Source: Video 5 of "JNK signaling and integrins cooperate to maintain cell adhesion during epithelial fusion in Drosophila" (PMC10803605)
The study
The authors film living Drosophila embryos during dorsal closure, when the lateral epidermis of the two sides moves over the dorsal side, which is covered by an extraembryonic single-layered tissue, the amnioserosa. They compare wild type embryos with JNK pathway and integrin mutants.

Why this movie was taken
It shows an embryo homozygous for mys1, a zygotic null allele of myospheroid, which encodes an integrin β subunit. Ubi-LifeAct-YFP (grey) labels filamentous actin. Dorsal view, anterior left, single panel. The amnioserosa is the large central oval at the start; the surrounding tissue is epidermis, and its border with the amnioserosa is the leading edge. Confocal time-lapse, compiled from about 20-30 optical sections per time point. The printed clock runs from 00:00 to 18:48 over 95 frames, probably hours:minutes (about 12 min per frame), although the methods state one stack every 5 min. Scale bar 30 µm.

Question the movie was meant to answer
How do the amnioserosa, the epidermis and their shared border behave over time in an embryo lacking this integrin subunit?

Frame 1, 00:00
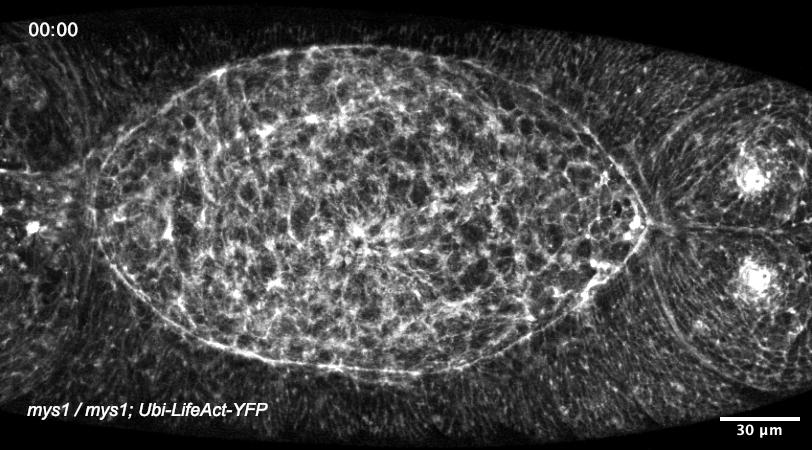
Dorsal closure depends on two sheets working together: the amnioserosa, a single layer of large cells covering the dorsal gap, and the lateral epidermis on either side. In wild type embryos, amnioserosa cells contract in pulses through apical actomyosin, shrink and drop out. The epidermal front cells build a contractile actin cable along the leading edge, and their protrusions zip the two flanks together from the corners (canthi). Integrins containing the Mys β subunit anchor cells to matrix and help attach the amnioserosa to the underlying yolk and to the epidermal margin. This embryo cannot make Mys from its own genome, though maternal product probably supports earlier stages, so the movie tests whether tissues and border hold as closure loads them.

For now the system is intact. The amnioserosa still spans an opening of roughly 210 by 120 µm, with F-actin in a patchy meshwork and bright foci, probably contractile, although the projection may add signal from deeper layers. A nearly continuous F-actin line marks the leading edge, and its smooth outward bow suggests a cable under tension. The flank epidermis is aligned toward it. Posteriorly, the flanks already meet in a midline seam between the paired, probably spiracle-forming, lobes. I see no clear tear at the border.

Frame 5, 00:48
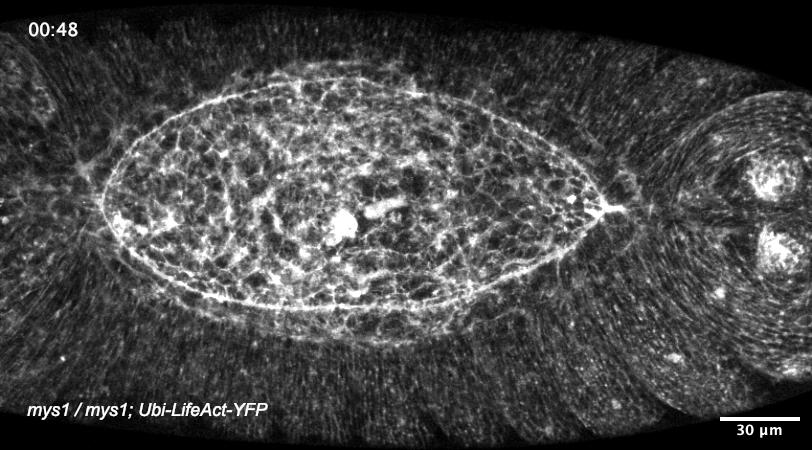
Closure is progressing despite the missing zygotic Mys, but the flanks converge more than they zip. They bring the gap from about 120 to 88 µm wide, while its length falls only from about 207 to 190 µm. By the printed clock that is roughly 0.75 µm/min for both sides together, close to the 0.85 µm/min of the paper's wild type film, which prints the same clock. Contractile force therefore still seems to reach the border, perhaps helped by maternal integrin and cadherin junctions. In that wild type film, however, the canthi bring the gap from about 196 to 146 µm long as it narrows from 79 to 38 µm.

The F-actin cable is now stronger and flatter, and meets in a sharp posterior canthus beside small, tightly packed amnioserosa cells. This canthus has advanced, so zipping has probably begun there; the anterior end stays blunt and almost still. In wild type the posterior canthus also forms first (PMC7642946).

Outside the cable, an F-actin meshwork widens to about 10 µm on one flank, less on the other. This is probably peripheral amnioserosa tucking beneath the epidermis, since the wild type film shows a similar strip. In the central amnioserosa, one F-actin-rich body appears, then a second, rounder one; these may be delaminating cells or hemocytes. I see no clear tear.

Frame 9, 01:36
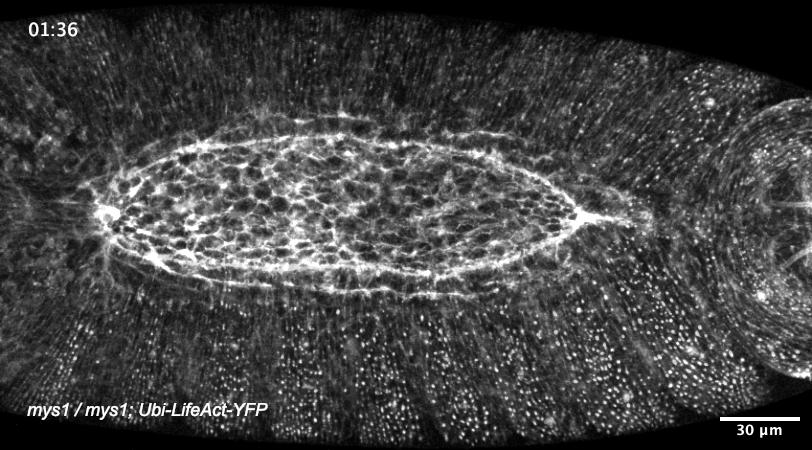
Narrowing continues at a steady pace, but zipping lags at the anterior end. The flanks bring the gap from about 88 to 51 µm wide, again roughly 0.75 µm/min, while its length falls only from about 190 to 178 µm. Force transmission to the border therefore shows no sign of failing yet. The shortening comes almost entirely from the posterior canthus; the anterior canthus draws into an acute, F-actin-rich corner but does not advance. In wild type the anterior canthus normally zips faster than the posterior one (PMC7642946), and in the paper's wild type film both ends have advanced by this time and leave only a small opening. Adhesion or protrusion at the anterior corner may therefore already be impaired, although a head involution defect could also hold it back.

The amnioserosa cells become compact and clearly outlined, which suggests that they are contracting apically. The F-actin-rich bodies come and go, so they were probably moving hemocytes or extruding cells.

Outside each cable, the meshwork resolves into a strip about 8 µm wide with a sharp outer edge, as in the wild type film, so it is probably normally tucked amnioserosa, though projection cannot prove attachment.

The epidermis also gains segmental rows of F-actin puncta, first posteriorly, probably cuticular hair or denticle precursors. They rise at about the same clock time as in the wild type film, so epidermal differentiation is not delayed.

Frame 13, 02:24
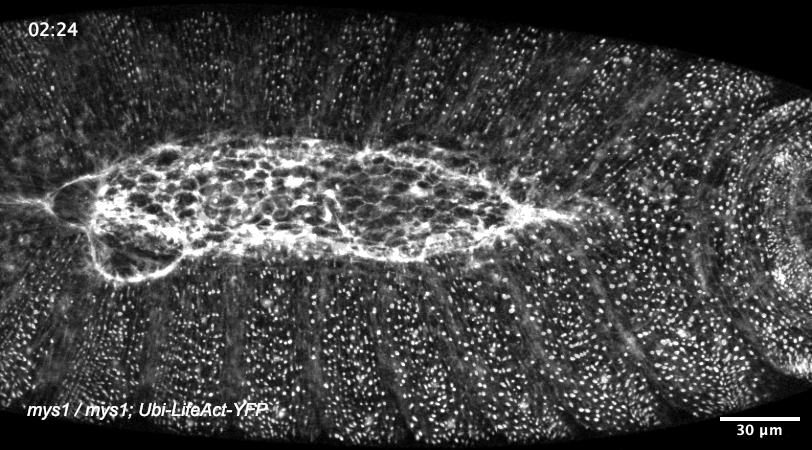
The border now fails anteriorly, where the canthus had not advanced: the amnioserosa pulls away from the epidermis while still contracting. Separation starts at the anterior canthus by 02:00, where a small gap opens and enlarges. Between 02:12 and 02:24, a second breach, about 35 by 20 µm, opens abruptly along the adjacent flank. The epidermis keeps an F-actin-rich rim that bows outward, while the amnioserosa edge bunches inward, as expected when opposing tension is released. Without zygotic Mys, adhesion at this loaded margin is probably too weak as maternal protein runs down, although a tear within peripheral amnioserosa cells is possible.

The amnioserosa's anterior end hardly moves, while the epidermal canthus retreats about 20 µm. The posterior canthus advances about as far, so zipping probably continues there. Mid-gap narrowing slows sharply, to roughly 40 µm wide; the paper's wild type film is already closed by about 02:00. The outer strips narrow and merge with the now irregular cables, so tucked amnioserosa is probably being drawn out from beneath the epidermis. The epidermis meanwhile keeps differentiating, its F-actin puncta spreading across both flanks.

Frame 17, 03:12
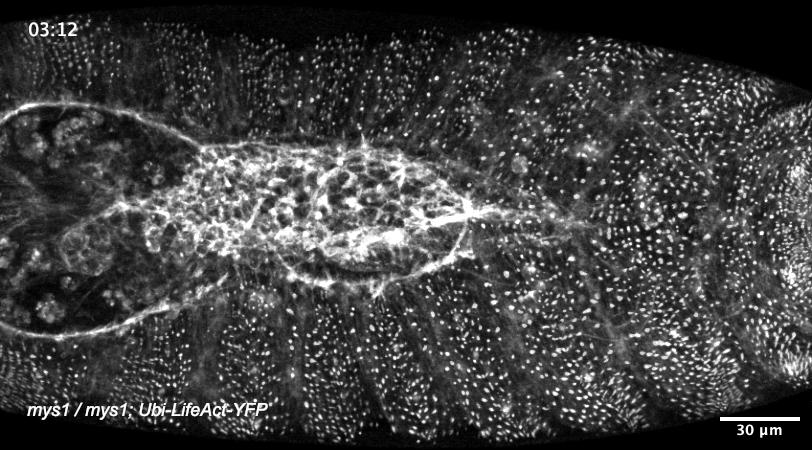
The amnioserosa is losing its hold on the epidermis at several sites, and closure goes into reverse anteriorly. By 02:36 the canthus gap and flank breach have joined, and detachment then spreads to the opposite flank. The epidermal margins spring apart, opening the anterior hole from about 46 µm wide at 02:36 to 67 at 02:48 and 87 at 03:12. This fast-then-slowing retreat suggests tension being released, resisted by tissue drag. Each margin keeps a smooth, F-actin-rich rim, so the cable probably persists but can no longer draw the flanks together.

The freed amnioserosa withdraws posteriorly, and its anterior cells shrink into a tighter meshwork, so they can evidently still contract. By 03:12 another breach, roughly 65 µm long, separates it from one posterior flank, showing that weakness is not confined to the anterior margin. The posterior canthus still advances about 20 µm, so zipping probably continues there.

The hole exposes internal tissue, including clustered, vesicle-filled cells, possibly hemocytes, and a cell-rich ball of unclear identity.

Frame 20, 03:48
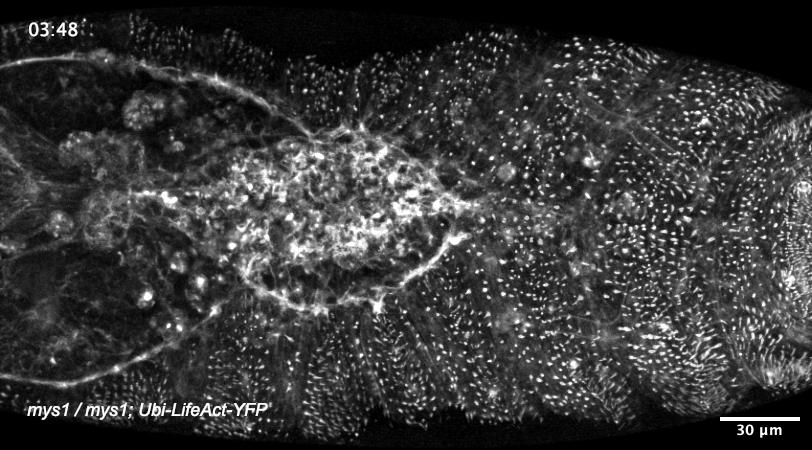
Detachment keeps peeling back, and closure now stalls posteriorly too. The anterior epidermal margins retreat steadily, widening the hole from about 87 to 123 µm at roughly 1 µm/min. The slowing I read as elastic recoil has therefore not continued; a sustained pull, perhaps epidermal tension or internal pressure, is more likely, with fewer attachments resisting it.

On one flank, a small slit opens behind the last anterior attachment, leaving an F-actin-rich tether at 03:36. By 03:48 the tether is gone, slit and hole have merged, and the attachment point has jumped about 35 µm posteriorly. Resistance thus seems to fail in steps as load shifts to the remaining adhesions.

The opposite posterior breach stays open, crossed by thin strands, and its rim has separated from the amnioserosa tip beside the canthus, which no longer advances. Zipping has probably stopped there. The amnioserosa's cell outlines fragment into irregular F-actin foci, suggesting that the sheet is losing organisation, though tilting in projection may contribute.

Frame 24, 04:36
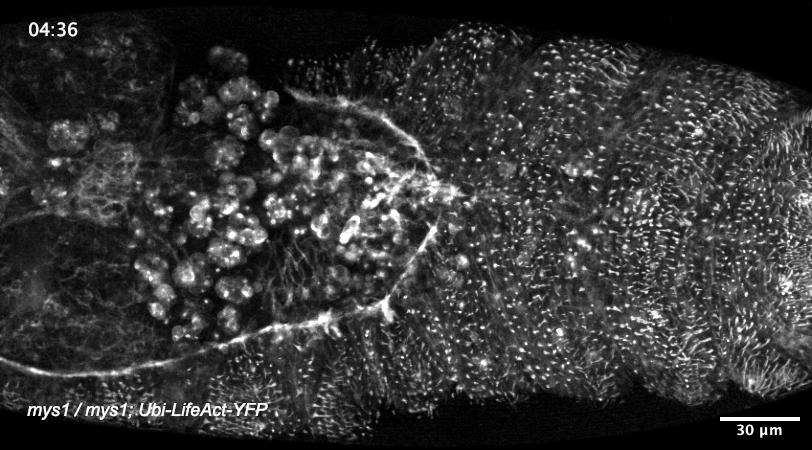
The amnioserosa now comes apart as a tissue, instead of just peeling away. At 04:00 a contracted sheet still fills the posterior gap, but the anterior hole and posterior breach merge along one flank as its attachment releases. By 04:12 the opposite flank has lost its hold too, leaving the clearest remaining link at the posterior canthus.

The sheet then breaks up from its anterior end, and by 04:36 lobed, vesicle-filled bodies replace most of it. Their appearance as the sheet shrinks suggests dying, blebbing amnioserosa cells, perhaps through detachment-induced death, although some may be hemocytes engulfing debris. Tilt in projection therefore cannot explain the earlier loss of outlines.

Freed from both sides, the epidermal margins spread from about 66 to 87 µm apart across the former mid-sheet, yet keep their F-actin cables. The margin beside the posterior canthus creeps about 8 µm anteriorly while marks in the epidermis behind it barely move, so the corner is still being drawn forward, by its cable or by the last amnioserosa link. Fine, nearly parallel F-actin fibres outlast the overlying sheet, so the strands I saw crossing the breach may be underlying visceral muscle. Epidermal puncta lengthen into streaks, as expected for growing hairs or denticles.

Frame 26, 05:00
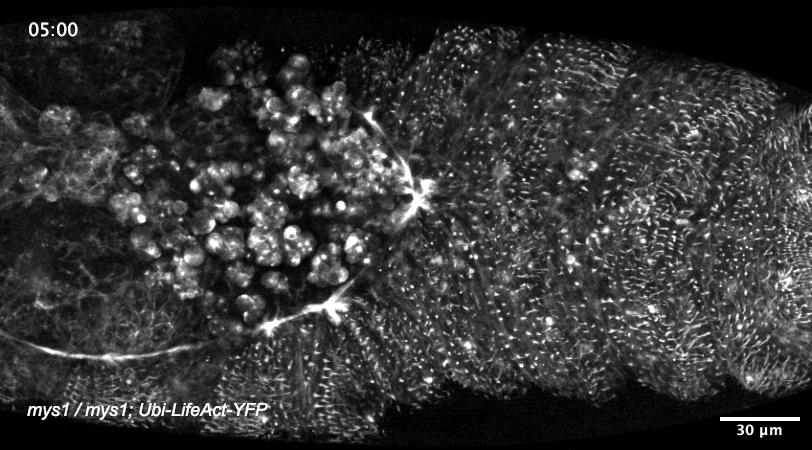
The epidermal leading edge now loses its continuous cable, as F-actin gathers into a few bright, star-shaped foci. At 04:36 the cable already carried small tufts on one flank. A weak stretch appears between the canthus and the nearest tuft by 04:48, and by 05:00 two stretches of that flank are faint, with a dense cluster at the canthus. Flank epidermis fans in toward these foci, so actomyosin is probably contracting locally and puckering the margin, although edge curling could dim parts of it.

The margin is not simply recoiling. Mostly after 04:48, the tufts on that flank shift about 20 µm anteriorly and the canthus about 8 µm, while the posterior epidermis barely moves. Local contraction or renewed zipping could explain this; muscle activity is unlikely so early, since the paper's wild type film shows no obvious body movement until about 14:00 on the same clock.

The amnioserosa keeps breaking up: lobed, vesicle-filled bodies replace most of the posterior remnant, leaving a small meshwork beside the canthus, its last apparent foothold. The deeper parallel fibres are barely visible now, perhaps hidden by these bodies.

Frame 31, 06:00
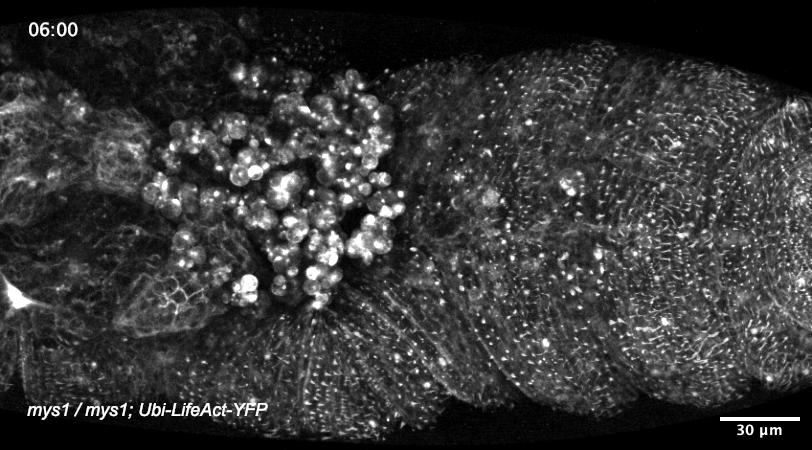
The leading edge is breaking into isolated contractile nodes and then losing most of them. Beside the canthus, the cable on one flank fades by 05:12 and is gone by 05:24, while its tuft moves about 30 µm away. On the other flank, two tufts merge into one star by 05:24, and a separate anterior stretch shortens into a dense focus. F-actin is therefore probably still contracting, but without continuity each segment gathers locally.

The canthus shifts about 17 µm anteriorly by 05:36, yet both flanking foci end up farther from it, which argues against the renewed zipping I considered. By 06:00 the posterior foci have disassembled or lie hidden under cells, although epidermis still fans toward one remnant, so the pucker persists.

The amnioserosa's last meshwork beside the canthus has also given way to lobed bodies, now densely packed in the opening, consistent with death and debris collection. Beside them, polygonal outlines reveal an exposed internal epithelium, possibly gut.

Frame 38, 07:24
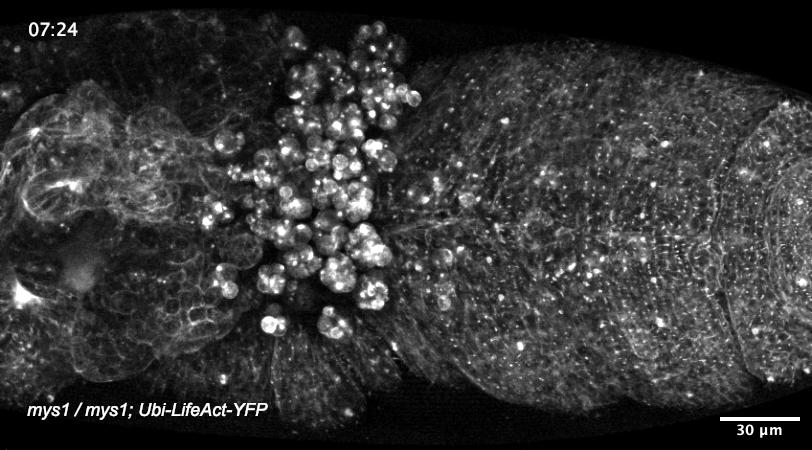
The dying amnioserosa is now mostly resolving into separate cell-sized bodies. At 06:00 the opening held a crowded field of overlapping vesicles; by 07:24 many have become discrete, rounded clusters about 10-15 µm across, packed with F-actin-outlined vesicles. This suits macrophage hemocytes loaded with debris better than freshly blebbing cells, but without a hemocyte marker, rounded apoptotic cells remain possible. Similar bodies lie beside the canthus, probably beneath the epidermis.

The field's anterior boundary shifts about 25 µm posteriorly, while smooth-surfaced internal lobes expand into view, so exposed gut is probably bulging through the unsealed opening. The gap does not reclose. The anterior F-actin focus persists; the flank pucker's small focus, visible again at 06:12-06:24, fades as its fan narrows. It was therefore partly hidden at 06:00, not fully disassembled.

The posterior epidermis loses most F-actin streaks by about 06:48, and its segmental outline smooths. Hair or denticle precursors probably disassemble as cuticle forms. The paper's wild type film loses its puncta over nearly the same clock times, so this step appears to run on schedule without closure.

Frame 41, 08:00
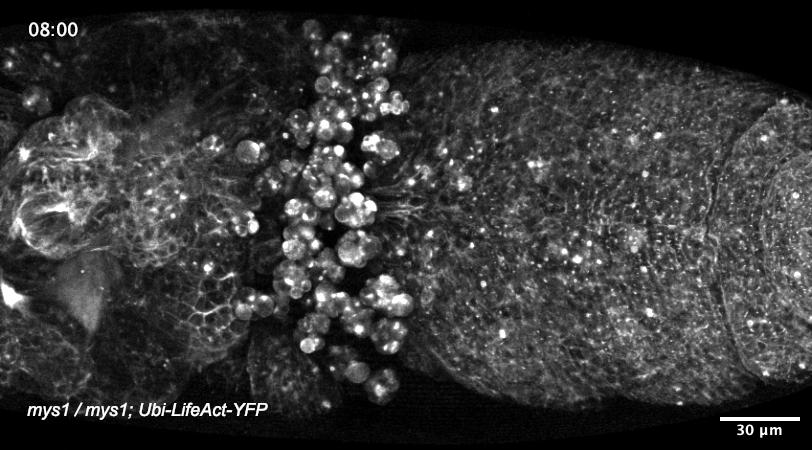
The internal tissue appears to keep bulging against the dying amnioserosa and its probable phagocytes. The field's anterior edge moves another 15-20 µm posteriorly while the posterior margin stays nearly fixed, squeezing the bodies into a narrow transverse band. Mostly after 07:48, bodies reach about 20 µm farther down one flank as the epidermal fan there shrinks, so this margin is probably retracting or curling away and the opening has not resealed.

The bodies remain rounded and largely shift with their neighbours, without evident protrusions. In pupae, hemocytes lacking Mys migrate poorly but still extend filopodium-like protrusions (PMC3744071). Poor migration therefore does not exclude hemocytes, while the smooth, rounded outlines fit dying cells somewhat better, unless fine protrusions are too thin to see here. One body now shows a large, smooth vesicle with an F-actin-rich cap, possibly a swelling bleb or a phagosome.

From 07:48, the exposed polygonal epithelium shows stronger junctional F-actin, suggesting local contractility, unless it simply rose into better view. The posterior epidermal puncta rows blur further, consistent with continuing disassembly of hair or denticle precursors.

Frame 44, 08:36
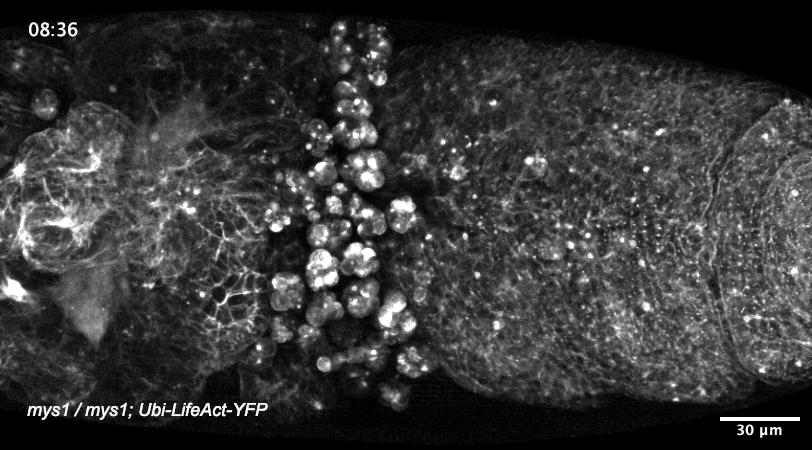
The internal tissue keeps advancing through the unsealed opening and drives the loose bodies posteriorly. The probable gut epithelium moves about 7 µm that way, while anterior bodies travel farther: the one with the large vesicle and F-actin cap appears to move about 28 µm at a steady pace, packing into the transverse band. Passive displacement fits the shared direction, though different distances leave some independent migration possible. That cap persists throughout, which weakens my phagosome idea, since cup F-actin usually disassembles within minutes; a stable bleb fits better.

In the internal epithelium, F-actin-rich junctions spread toward the midline, and their brightest edges change between time points. This favours active junctional contraction, although the tissue may also be rising into view.

At the posterior margin, the fan of puckered epidermis persists until 08:24, then disappears where a body arrives, so it may be covered, not relaxed. Fine puncta rows remain in the posterior epidermis, so disassembly there is incomplete.

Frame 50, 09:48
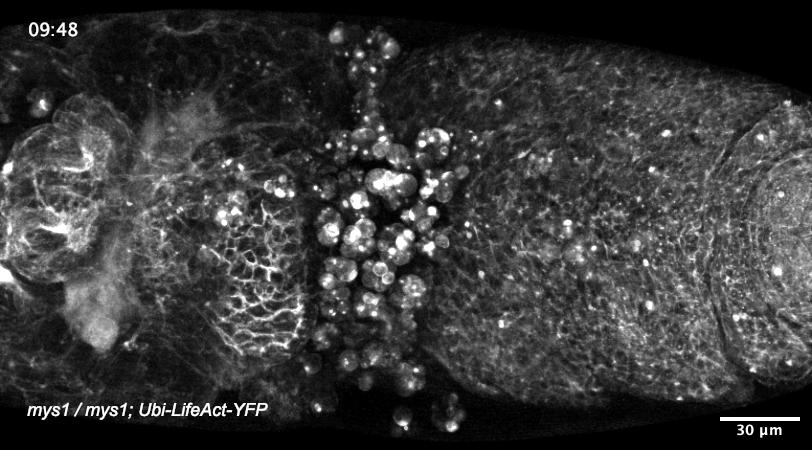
The exposed internal epithelium, probably gut, is contracting at its junctions while bulging farther into the unsealed opening. F-actin gathers at a central node by 08:48, and at 09:00 cell outlines converge on it like a star. By 09:24 the node has dispersed, and by 09:48 polygonal cells occupy that region. Such reversible rearrangement means the tissue is not merely rising into view, and suggests locally pulsing actomyosin. Elsewhere, long edges aligned along the body axis persist, so those cells are probably under anisotropic tension. The network lies inside a thin, smooth contour, consistent with apical junctions seen through an outer gut layer.

Farther anterior, another organ becomes distinct: two diffuse F-actin-rich masses, one on each side, joined by a fainter band across the midline, with one mass brightening markedly. Their paired layout suggests brain neuropil and its commissure, exposed through the opening, although detached, rounded muscle is possible without integrin.

The epithelium advances about 13 µm posteriorly by 09:24, then nearly stops. Adjacent bodies continue a few micrometres farther, leaving a narrow gap, so direct pushing cannot be their only transport; fluid flow or some migration may contribute. The posterior epidermal margin barely moves, showing no renewed closure.

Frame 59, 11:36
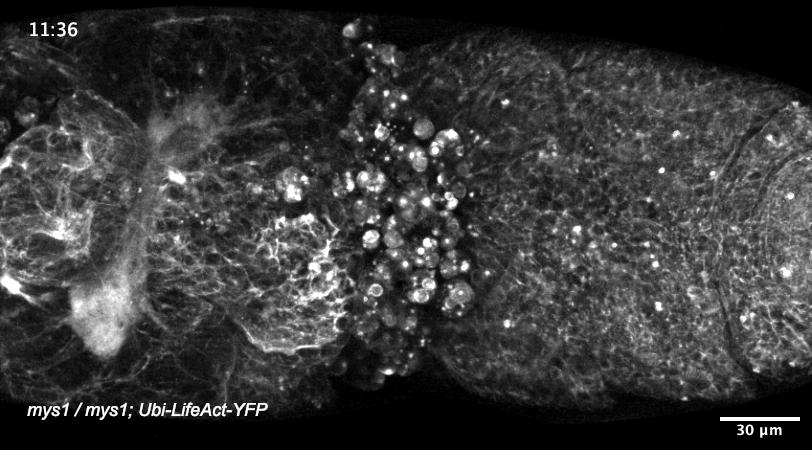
The probable gut epithelium resumes bulging through the unsealed opening, so its stop after 09:24 was only a pause. Its posterior edge advances about 15 µm, mostly before 11:00, closing the narrow gap and crowding the loose bodies against an almost stationary epidermal margin. Two bodies riding near its surface travel about 24 µm, so the sheet's motion does not fully account for theirs.

The epithelium's polygonal network reorganises more lastingly than in the earlier pulse. F-actin gathers into a node by 10:48, then into thick, irregular strands beside the posterior edge, while outlines elsewhere become sparse and the flank border rounds into an F-actin-rich arc. Strong local contraction probably pulls the cells into a dome; loss of epithelial organisation or a rotating surface could also contribute.

The paired anterior masses keep gaining F-actin signal, unevenly: the bright core of one roughly doubles in area, and the band joining it to its dimmer partner becomes a distinct tract, with fine fibres radiating from its base. Growing brain neuropil would explain this, though better exposure could contribute.

Many bodies now look smaller and more separate, with fewer packed vesicles, suggesting fragmentation or digestion. The epidermis shows no renewed closure.

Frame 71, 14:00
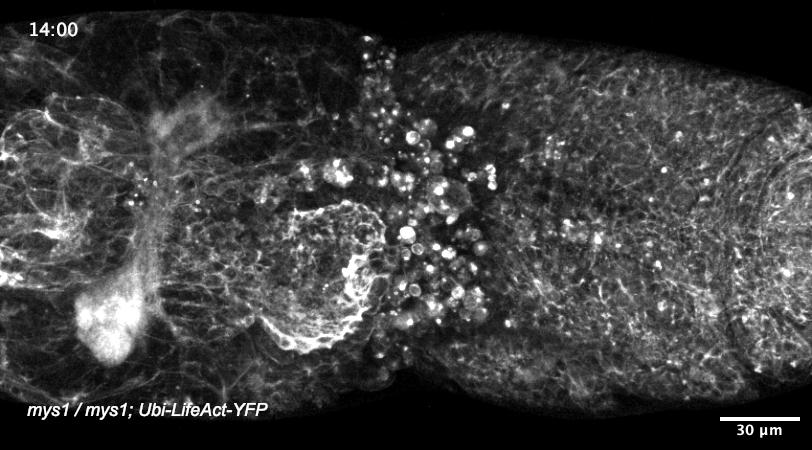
The probable gut epithelium gathers its F-actin into a scalloped border around an expanding, dome-like region. At 12:24 an arc encloses a patch about 27 µm across. By 14:00 it has extended and nearly joined the flank arc, outlining roughly 45-50 µm, while the polygonal network inside gives way to fine, granular F-actin. The peaks in the border suggest tension at cell junctions. However, the outline widens, so my contraction-driven dome is too simple: internal pressure probably stretches the tissue. Dim, rounded cells lie just outside the border near a bright indentation, so it could also be the apical edge of an inflating lumen, or the rim of a defect in the sheet.

The epithelium advances about 10-17 µm, and one traceable body beside it moves about 14 µm, so direct pushing now explains its transport well. The loose bodies grow smaller, more compact and farther apart, supporting continued fragmentation or digestion. The epidermis does not reclose.

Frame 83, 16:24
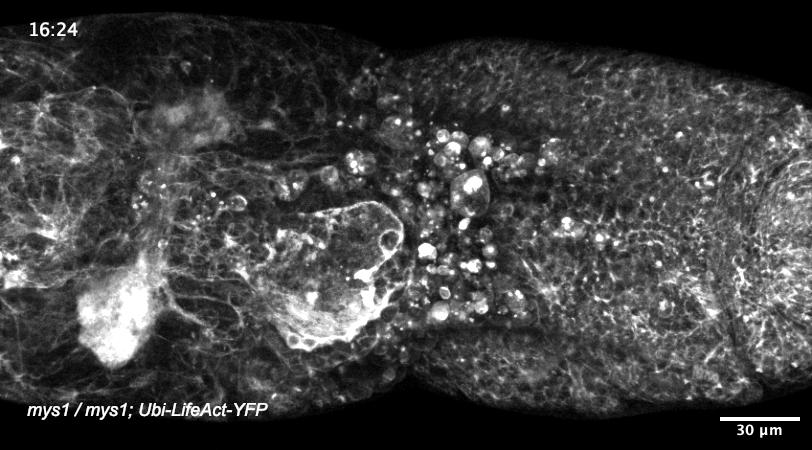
The probable gut epithelium is reorganising more than advancing: its posterior edge moves only about 6 µm, mostly before 15:36. The posterior border smooths as its peaks flatten and the internal meshwork clears, as expected if pressure stretches a dome-like surface or junctional tension evens out. On one flank the scallops persist, and fine F-actin fibres run alongside them, so tension there is probably directional.

The F-actin at the indentation condenses into a few dense clumps, suggesting local contraction or collapsing, dying cells. Just inside the posterior rim, a tangle resolves by 16:00 into a clean ring about 8 µm across, perhaps a rounded cell outline, a vacuole or a small hole. The dim cells outside the border still form a layer, which favours a lumen edge over a free tear.

Among the loose bodies, one large vesicle, about 15 µm across, appears to contain its F-actin-rich mass from 15:36, reviving engulfment as a possibility, though overlap could mimic it. Several neighbours now look swollen, so fragmentation is not uniform. The epidermis does not reclose.

The body also stays still: the posterior epidermis shifts less than 1 µm between time points, whereas the paper's wild type film starts moving about 14:00 on the same clock. Muscles that cannot hold their integrin attachments, or damage from the open body, could explain this.

